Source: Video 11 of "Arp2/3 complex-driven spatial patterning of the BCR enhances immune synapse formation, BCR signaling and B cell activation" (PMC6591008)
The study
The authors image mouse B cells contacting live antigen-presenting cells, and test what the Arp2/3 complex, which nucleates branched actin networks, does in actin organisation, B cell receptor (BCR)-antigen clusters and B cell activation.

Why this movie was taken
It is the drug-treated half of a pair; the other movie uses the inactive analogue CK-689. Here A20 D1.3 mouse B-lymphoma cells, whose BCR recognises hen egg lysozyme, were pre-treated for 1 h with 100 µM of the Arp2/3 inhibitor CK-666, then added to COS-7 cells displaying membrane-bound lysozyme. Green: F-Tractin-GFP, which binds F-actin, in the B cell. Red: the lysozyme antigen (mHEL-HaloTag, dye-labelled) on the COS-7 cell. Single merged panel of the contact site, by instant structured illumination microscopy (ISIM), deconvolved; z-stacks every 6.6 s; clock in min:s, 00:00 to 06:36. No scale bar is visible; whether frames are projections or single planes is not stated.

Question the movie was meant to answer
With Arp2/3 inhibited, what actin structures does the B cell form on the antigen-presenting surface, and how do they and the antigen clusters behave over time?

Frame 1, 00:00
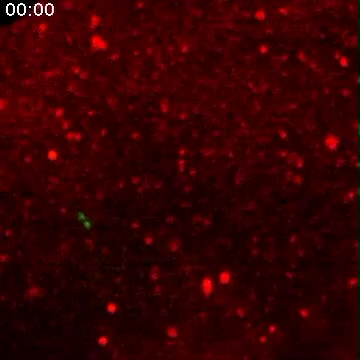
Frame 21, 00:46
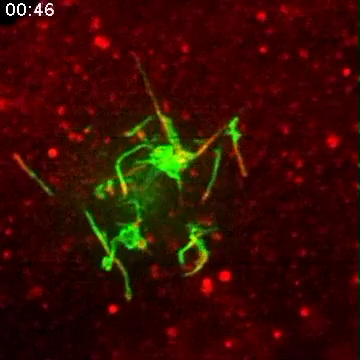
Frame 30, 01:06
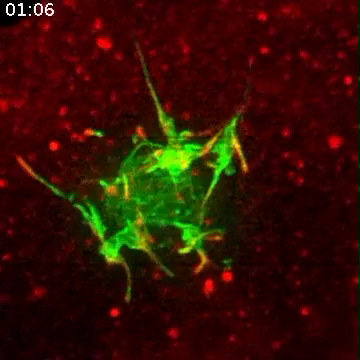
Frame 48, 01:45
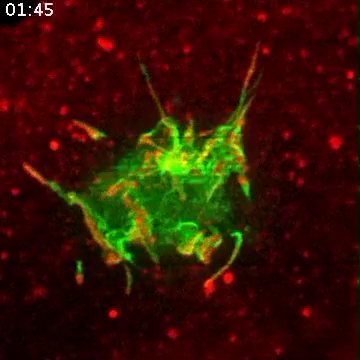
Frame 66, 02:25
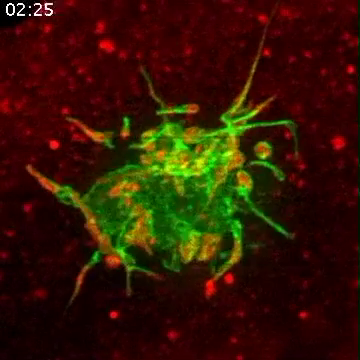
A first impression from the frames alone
The dominant actin hub forms on a row of antigen puncta that was there before landing. Seen: a short column of lysozyme puncta sits at this place at 00:00 and 00:13, before any distinct F-Tractin overlies it. At 00:19 the base of an upper process lies on the same spot, with antigen mixed into it, and by 00:33-00:46 the densest actin focus of the contact has grown there. Inference: a local antigen-rich site may decide where the B cell builds its main hub when Arp2/3 is inhibited, through local BCR signalling to formins or residual Arp2/3. The notes treat the pre-existing puncta as bystanders. Chance overlap is possible, because puncta are common and other bright puncta attract no hub.

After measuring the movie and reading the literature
Early actin hub covers two earlier antigen spots
In one drug-treated B cell the densest early actin patch covers two bright antigen spots that were there before the cell landed, but no other early actin in that cell, and none consistently in two other filmed cells, follows such spots, so a causal link is not shown.

What cannot be tested comes first. This is one hub in one CK-666 cell; no second CK-666 movie shows actin with antigen, there is no non-cognate antigen, and the depth of the puncta is unknown. Cause is therefore open.

What is seen: the first reader's picture is right. Two bright lysozyme puncta stand in a short column in the upper part of the future contact at 00:00 and 00:13, with green near background and little drift. By 00:19 the lower end of an actin process lies on them; by 00:39 they are inside the densest F-Tractin patch. The peak of that patch is about 10-12 pixels to the left, roughly half a micrometre, on antigen that was ordinary before landing.

Evidence for a link: randomly placed copies of the hub rarely cover two such bright puncta, 0.2% at 00:19 and 2-3% later. Covering one is commoner, 3% and then 10-12%. Two of seven newly appearing actin pieces lie on bright pre-landing antigen (combined p = 0.038), and one further bright punctum gains actin later. These numbers are uncorrected, and the hub was chosen because of the overlap.

Evidence against: with the hub piece left out the combined p is 0.54, and with its two puncta left out the other 29 show no excess of actin (p = 0.35-0.91). The brightest punctum of all and a bright neighbour of the column stay almost bare over the same period. The strongest foci are no closer to bright puncta than expected. In the other two movies, 0 of 7 (CK-689) and 0 of 3 (untreated) new pieces lie on bright antigen at p <= 0.05; the untreated cell gives two isolated nominal hits.

On order: at 00:13 an upper process is already present with its lower end about 20 pixels left of the column; at 00:19 the end is on the column while the upper part has stayed. If it is one process, its actin was not seeded by these puncta. A sideways swing and a cell coming into focus cannot be told apart.

The paper does not discuss this point in the passages read, and its figure of this cell begins after the hub has formed. Similar puncta exist in COS-7 cells shown without B cells. The nearest work, T cells building actin on ligand dots, loses that actin with CK-666; B cell foci are described as stochastic.

I commit to coincidence at about 65%, capture of a passing process at 20%, seeding at 10%. "Not real" refers to the proposed link, which is not established; the overlap itself is real.

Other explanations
1. The bright antigen captures or steadies a process made elsewhere, and so fixes the hub position: about 20%. For: the pair test, actin staying on the column, red at the lower punctum rising from 139 (frame 6) to 203 (frame 27), although red under bright green is affected by video coding. Against: no group effect without this hub, inert bright puncta, no consistent repeat.
2. The antigen seeds the actin there from nothing (first reader's stronger form): about 10%. Against: process seen at 00:13 before it overlay the column, peak off the column; related T cell dot-induced actin is lost under CK-666.
3. Something else, including B-cell-intrinsic polarity: about 5%; not testable.
Imaging artefact making the pre-landing column: under 2%; red is present at 00:00 with green near zero.
Cutting across these: whether the puncta are on the COS-7 surface or inside it. Similar round puncta are present in COS-7 cells shown without B cells under CK-689 and CK-666, so the B cell need not make them. If internal they could not bind BCR. Untested.

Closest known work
Nearest: PMC4355629 (passages opened). Human T cells make localised actin on anti-CD3 microdots immediately on contact. Same: actin at a pre-placed ligand spot. Differs: T cells, artificial dots, and the actin is lost with CK-666, whereas here the hub forms under CK-666.
PMC6917489 (passages opened): B cell actin foci arise stochastically, do not overtly colocalise with antigen, and are replaced by fibres under CK-666. Differs: plasma membrane sheets, after spreading, small transient foci.
PMC6591008 (source, passages opened): microclusters form on protrusions; hub site not examined.
PMC10715734, PMC9142150, PMC8236648: search abstracts only, none on pre-landing puncta.
Left as new: one overlap of a hub with pre-landing puncta on a live presenting cell under CK-666, without shown cause.

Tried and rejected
Mask-rotation test on all actin and on the hub at several thresholds (at frame 9, threshold 180, the picker chose another piece at (120,183), p = 0.03, not used for the hub). Puncta group test in three movies. Leave-column-out and single-punctum chance. Pair test, focus-to-punctum distances and new-piece test in three movies; in the frame 12 list, pieces touching earlier actin are excluded, so the 7 pieces are a subset. No test was corrected for the number of tests. My first version called the overlap chance in its title and gave the capture reading 10%; the pair test made me withdraw the first and raise the second. Searches: checks.

